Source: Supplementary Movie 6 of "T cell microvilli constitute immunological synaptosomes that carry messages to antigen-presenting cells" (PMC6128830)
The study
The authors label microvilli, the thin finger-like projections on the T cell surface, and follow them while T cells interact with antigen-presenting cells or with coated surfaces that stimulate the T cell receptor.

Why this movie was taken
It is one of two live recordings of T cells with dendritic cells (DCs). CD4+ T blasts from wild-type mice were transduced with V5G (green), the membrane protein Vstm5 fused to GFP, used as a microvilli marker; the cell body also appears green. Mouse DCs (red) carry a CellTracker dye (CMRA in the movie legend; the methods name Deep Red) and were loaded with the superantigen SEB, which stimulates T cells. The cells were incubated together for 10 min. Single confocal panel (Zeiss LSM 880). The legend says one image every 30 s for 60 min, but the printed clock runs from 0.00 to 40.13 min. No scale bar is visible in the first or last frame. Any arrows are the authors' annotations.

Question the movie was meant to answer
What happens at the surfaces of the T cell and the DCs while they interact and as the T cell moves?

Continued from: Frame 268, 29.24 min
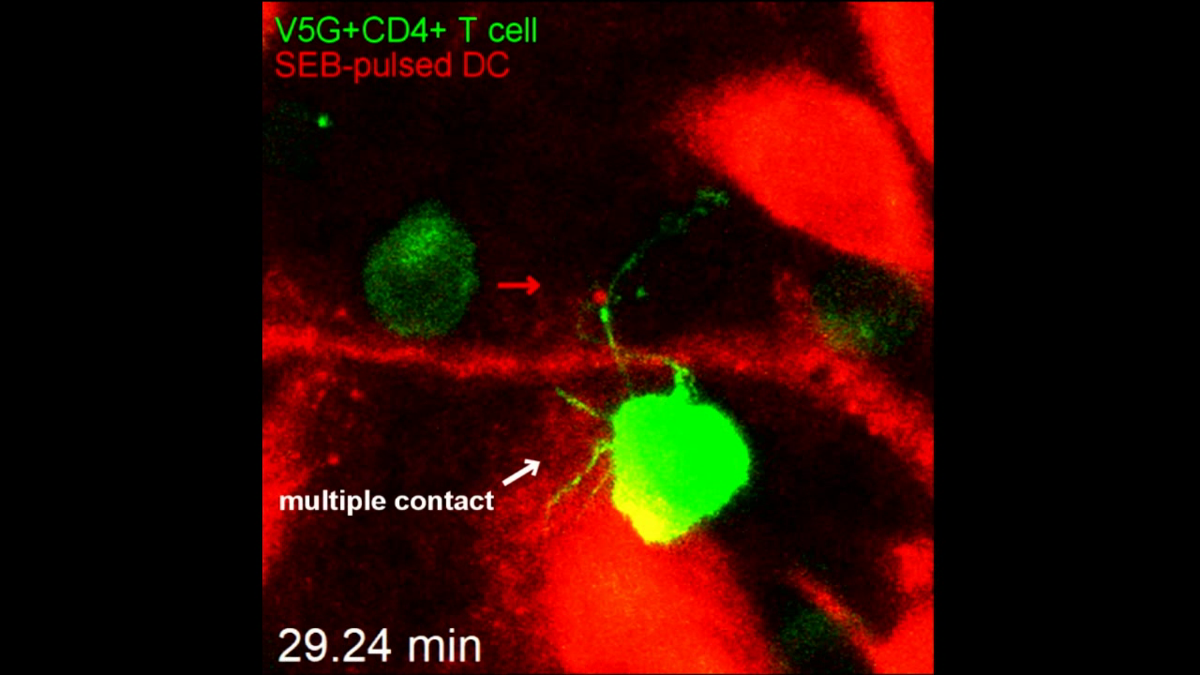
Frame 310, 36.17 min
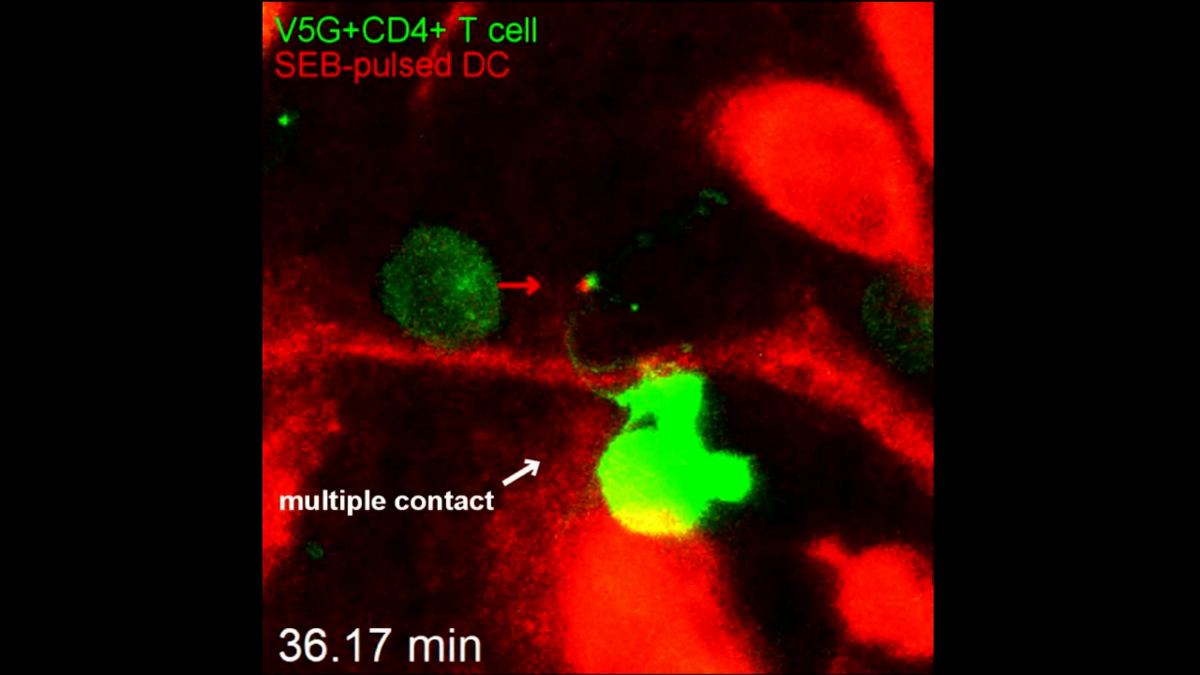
The T cell first pulls further from its contacts, then swings back between the dendrite and the second DC, still held by at least one flank tether. By about 31.2 min the body has moved another third or so of its width and is forming two lobes, the narrower one facing the dendrite; by 36.17 min it has come back about half a width. The flank strands run straight and parallel until 33.70 min, as expected for anchored membrane under tension. From 34.69 min the outer one is much dimmer but can still be followed to the same spot over the DC's edge, its tip having drifted only about a tenth of a body width since 29.24 min. The inner one is hard to follow, probably covered by the body. The contact outlasts the reversal, so recoil along held tethers is likely, perhaps with SEB signalling favouring retention.

Meanwhile the snagged stalk at the dendrite thickens into a broad lobe, and a blunt lobe grows on the free side, probably as cytoplasm flows along a held contact.

The slack thread still carries the DC particle, now beside a V5G bead. The pair swings back and forth with little net gain. Dim V5G still joins them to the old remnants at 34.19 min, but is mostly lost by 35.68 min.

The dimmer T cell crosses the dendrite and returns, without a visible tail.

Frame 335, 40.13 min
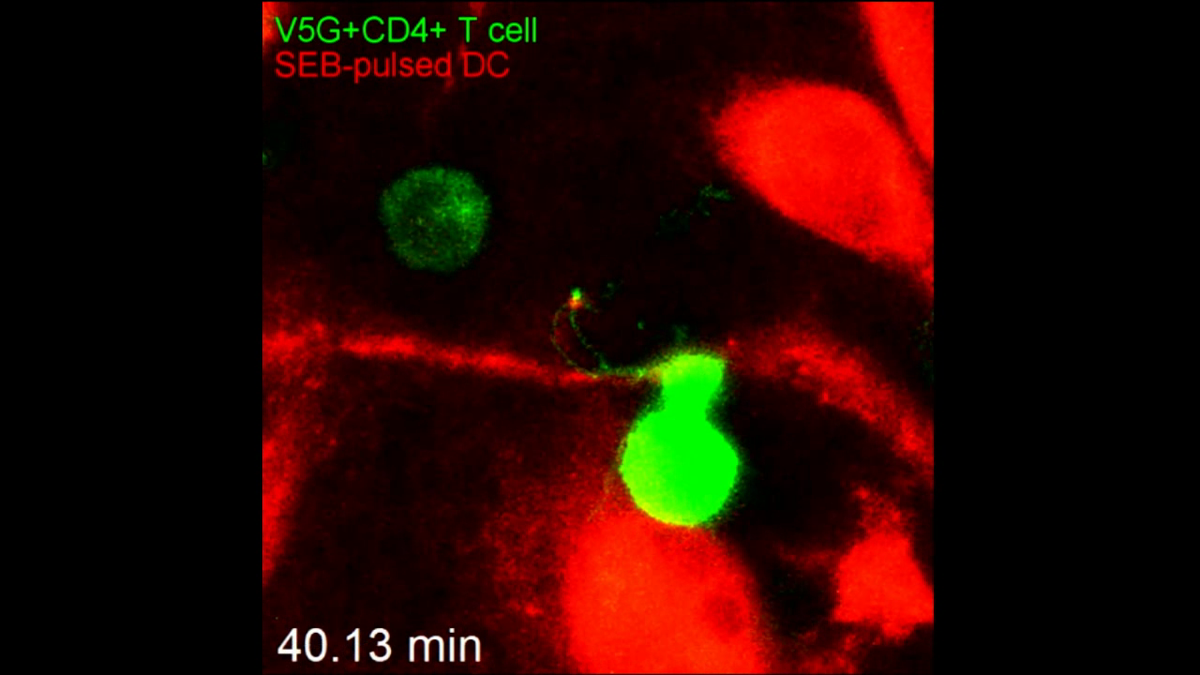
The T cell withdraws its free-side lobe within a minute and ends the movie pear-shaped, its rounded body joined by a neck to a lobe still held at the dendrite. Its overlap with the second DC shrinks to a narrow edge, so it probably recoils toward its firmest contacts without detaching.

As the body shifts sideways by about two fifths of its width at 37.16 min, it uncovers the upper part of the flank tethers: two V5G strands now run from the dendrite-side lobe to that DC's edge. Their far ends slip by about a quarter of a body width in the same step, after holding nearly still for about 10 min, so some bonds may be yielding. By 39.14 min the body covers the upper part again, leaving a short strand that dims to a faint trace at the DC's edge by 40.13 min. It still reaches the body, so membrane being left on the DC is not shown.

The thread now looks doubled, perhaps a folded tether, and still holds the DC particle and its bead. From about 37 min no V5G is visible across part of the gap between them and the pieces near the first DC. The tether may have broken at last, which would leave those pieces shed, but earlier dimming reversed.

The dimmer T cell leaves the dendrite and rounds up.

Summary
T cells probe DCs with microvilli whose receptors and integrins can bind the DC surface; actomyosin then drives crawling against those bonds. Here a V5G-positive T cell begins joined to one DC by a thin strand (0.00 min). As it crawls away, its rear becomes a tail with several membrane contacts on that DC (1.98–2.48 min), then frays into strands and loops (5.45 min). The last visible bridge to the DC's margin is lost by 5.94 min, and from 7.43 min the tail's tip stays almost fixed just short of it. At 9.41 min DC dye appears on the tail, and by 10.90 min it is one compact particle, which later moves towards the T cell as the thread is drawn in (19.32–26.26 min). The T cell crosses a long dendrite, reaches a second DC, and draws out new tethers there and at the dendrite (26.26–29.24 min). It pulls away until about 31.2 min, then recoils, ending pear-shaped and still held at the dendrite (40.13 min). At least one tether to the second DC can be followed through the reversal.

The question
The movie answers this partly. It clearly shows the T cell touching DCs through several thin V5G-positive extensions that lengthen into tethers as the body moves (2.48, 5.45, 28.74–29.24 min). It supports shedding of small pieces: a side strand breaks into V5G specks that stay in the gap (from about 19 min). The larger remnants near the first DC stay faintly linked to the thread until about 35 min and look separate only from about 37 min, so their release is less certain. DC dye stays on the T cell's thread from 9.41 min to the end, which fits passage of DC material, but its removal from a DC was not seen. The movie does not establish that T cell membrane is transferred onto a DC; the faint V5G at the second DC's edge (40.13 min) still reaches the T cell.

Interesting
The T cell's thread carries a DC-dyed particle for 30 min. Its specks appeared suddenly on the tail, away from the first DC. In another study cytosolic dyes passed poorly in trogocytosis (PMC2806835), so this may be a larger cytoplasm-containing fragment, or debris that stuck to the thread. I am only moderately confident that a living DC gave it up. Labelling DC membrane and MHC class II, with fast volumetric imaging, would show its origin and whether the T cell internalises it.

The tail's tip holds its position in the gap near the first DC for over 30 min, rather than clearly on its surface. It may be anchored to the substrate or an unseen DC process. In T cells crawling on stimulating bilayers, long V5G-positive protrusions fragment at the rear (PMC10205730). The persistence is clear; the anchor is not. Volumetric or correlative electron microscopy, and changing the coating, would test this.

The T cell keeps moving and changing shape without settling into one visible broad synapse. It may lack an SEB-responsive Vβ, or signal through scattered, short-lived contacts. My confidence is low, because signalling was not imaged. Calcium imaging with Vβ typing and a no-SEB control would separate these.

